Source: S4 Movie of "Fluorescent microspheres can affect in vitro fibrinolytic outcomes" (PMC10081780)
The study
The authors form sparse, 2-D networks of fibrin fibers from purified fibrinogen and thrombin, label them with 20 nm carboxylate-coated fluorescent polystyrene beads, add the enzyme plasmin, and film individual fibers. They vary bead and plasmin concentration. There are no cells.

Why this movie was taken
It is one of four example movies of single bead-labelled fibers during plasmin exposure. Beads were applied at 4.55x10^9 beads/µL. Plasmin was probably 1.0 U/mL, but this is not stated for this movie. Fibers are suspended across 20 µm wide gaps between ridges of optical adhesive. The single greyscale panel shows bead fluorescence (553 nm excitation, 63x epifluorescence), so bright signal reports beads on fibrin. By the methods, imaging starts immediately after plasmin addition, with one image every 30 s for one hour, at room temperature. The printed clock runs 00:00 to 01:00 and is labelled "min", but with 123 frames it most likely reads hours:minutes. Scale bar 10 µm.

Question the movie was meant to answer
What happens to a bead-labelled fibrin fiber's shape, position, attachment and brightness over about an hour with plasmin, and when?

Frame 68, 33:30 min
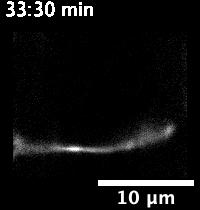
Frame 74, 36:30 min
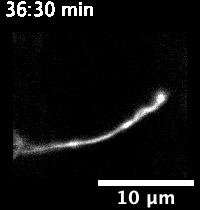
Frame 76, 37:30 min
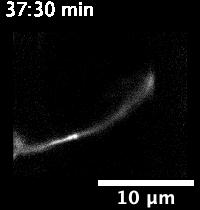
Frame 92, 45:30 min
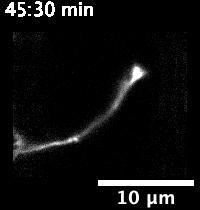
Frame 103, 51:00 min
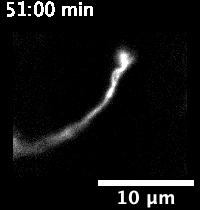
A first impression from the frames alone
Swings may be too large for thermal motion of an intact fibrin fiber. Frames show the tip moving by 1 to 4 µm, often reversing in 30 to 60 s, on a cantilever about 15 µm long. Fibrin fibers are generally reported as roughly 100 nm thick with moduli in the MPa range; a simple clamped-rod estimate with such values gives thermal tip excursions well below 1 µm. Inference: either flow drives the swings, or the core has become far more flexible through internal plasmin cleavage without losing length or bead signal. Bead brightness would not reveal such hidden softening. The actual thickness and modulus of this fiber are unknown.

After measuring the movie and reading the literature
Freed fibrin fiber's fast swings fit thermal motion
In the one fiber measured, the end freed by plasmin jitters by about half a micrometre around a slowly drifting shape, and that jitter is no larger than ordinary heat-driven motion of a thin, soft fibrin rod would give, so hidden softening is not needed, although flow was not ruled out and the slow drift, which is most of the movement, is unexplained.

The swings are real, but the argument that they are too large for heat does not hold. All measurements of them come from one fiber.

Three things come first because they limit the answer. No movie has tracer beads or a freed fiber without plasmin, and the diameter was not measured. The way displacement grows along the fiber fits uniform flow about as well as thermal bending. And about 90% of the tip's total variance is slow wander over minutes, which a rod that relaxes in seconds does not explain.

Plasmin frees the right end between frames 67 and 68, leaving about 16.6 µm attached at the left. In 53 consecutive pairs the tip moves a median of 1.2 µm and at most 4.2 µm; sideways steps are smaller, median 0.67 and at most 2.4 µm. While tethered, the same fiber jitters by at most 0.05 µm. Around its slowly changing shape, the freed end jitters with an SD of about 0.6-0.7 µm near the tip, without steady growth across the free period.

For a clamped rod, tip variance is L³/(3Lp). A 17 µm fiber 100 nm thick with a modulus of 1-4 MPa should jitter with SD 0.6-1.2 µm and forget its position in about 1-3 s. Published fibers run from 1 to 28 MPa. The fast jitter has little memory at 30 s, and correlations between base and distal bends lie between the thermal and flow simulations. A slack fiber held at both ends in S2 moves only 0.06-0.08 µm, the order expected of a thermal rod. So heat is sufficient for the fast part; that it is the cause is inference, about 65% likely.

Flow remains possible. Softening is not needed, but not excluded: stiffness goes as the fourth power of diameter, and at 130 nm and 4 MPa the predicted jitter is only 0.34 µm. A loose root also contributes.

Of three other movies, one (S3) shows a freed fiber sweeping several micrometres before it sticks; in S1 the fiber collapses within about a minute of its cut.

The source paper calls these ends 'loosely floating' and cites this movie, without measuring them; Figs 1d and 5B show or count the outcome only. PMC4340865 already reports 'thermal vacillations' of loosened fibers and thermal fluctuations after lysis. What is added is a rough rigidity, about 5-13e-24 N m², from one fiber. The finding is ordinary.

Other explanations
FLOW OR VIBRATION drives the fast part (about 0.2). For: spatial profile fits as well (better with base at 0); adjacent chord correlation 0.81 equals the load simulation; slow wander may itself be flow. Against: little memory at 30 s; S2 slack fiber hardly moves, though it is held at both ends and is another sample. Not excluded.
HIDDEN SOFTENING contributes (about 0.2; can coexist with thermal motion, which would still drive the swings). For: at 130 nm and 4 MPa the predicted tip SD is only 0.34 µm, so a thicker or stiffer native fiber would require it; the sister study's fibers at similar thrombin have 89% of diameters below 184 nm, so 130 nm or more is quite possible. Against: not required at 100 nm and 1-3 MPa; no steady rise in amplitude (0.55, 0.76, 0.66 µm), though the first third is the lowest and n is small; softening before release cannot be judged.
LOOSE HINGE at the forked root: contributes, as the root blurs and tilts (frames 118-123). A pure hinge fits worse with base at 0 or 2 µm (0.99 and 0.48 vs 0.25 and 0.09) and is comparable with base at 3 µm (0.205 vs 0.15).
TRACKING OR FOCUS ARTEFACT: not the main source (at most 0.054 µm on the in-focus tethered fiber). That control does not include the heavy defocus of the freed fiber, so some inflation of tip steps is likely.
SLOW WANDER: relaxing rest shape, viscoelastic creep, a slowly moving root or weak flow; cannot tell.

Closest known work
PMC4340865 (opened in part) is nearest: single fibrin fibers on ridges with plasmin. It reports 'thermal vacillations' of elongated fibers, 'nonexistent in taut fibers', 'thermal fluctuations observed after fibrin lysis (Fig. 2K, L)', and no further degradation after the first cut. Same: loosened fibers fluctuate, attributed to heat and loss of tension. Differs: no amplitude compared with rod theory in the passages read. What is left as new: only a rough rigidity from one fiber.
PMC4816776 (opened in part): single-fiber moduli 1-28 MPa, falling as D^-1.6 (plasma) or D^-1.4 (purified), diameters about 20-400 nm; stress relaxation 2.3 s and 34 s. Sets the feasible range; no swaying in the passages read.
PMC5654258 (opened in part): internal structure of fibrin fibers, labelled with the same kind of 20 nm beads for force tests; nothing on swaying in the passages read.
PMC7362082 (opened in part): fibrin network model; not useful here.
PMC10081780: the source, 'loosely floating'.
Searches on persistence length, plasmin softening and thermal fluctuation of fibrin gave no direct match.

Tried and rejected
Raw tip position as the amplitude: rejected, since it mixes foreshortening, defocus and tip curl, and failed in frame 71 (8.7 µm false jump). First bend-correlation table: noise-dominated, replaced by second-difference chord angles. Profile fitting to separate thermal from load: inconclusive. Second-difference SD of 0.67 µm as the pure fast part: too high, because slow wander leaks in; corrected to about 0.57 µm from the structure-function intercept. S2 columns 150-180: rejected, because the bright scale bar (row 122) lies inside the measuring window there; columns 100-140 kept. Search for the original 1.7 MPa bending paper failed, so that value is recalled.

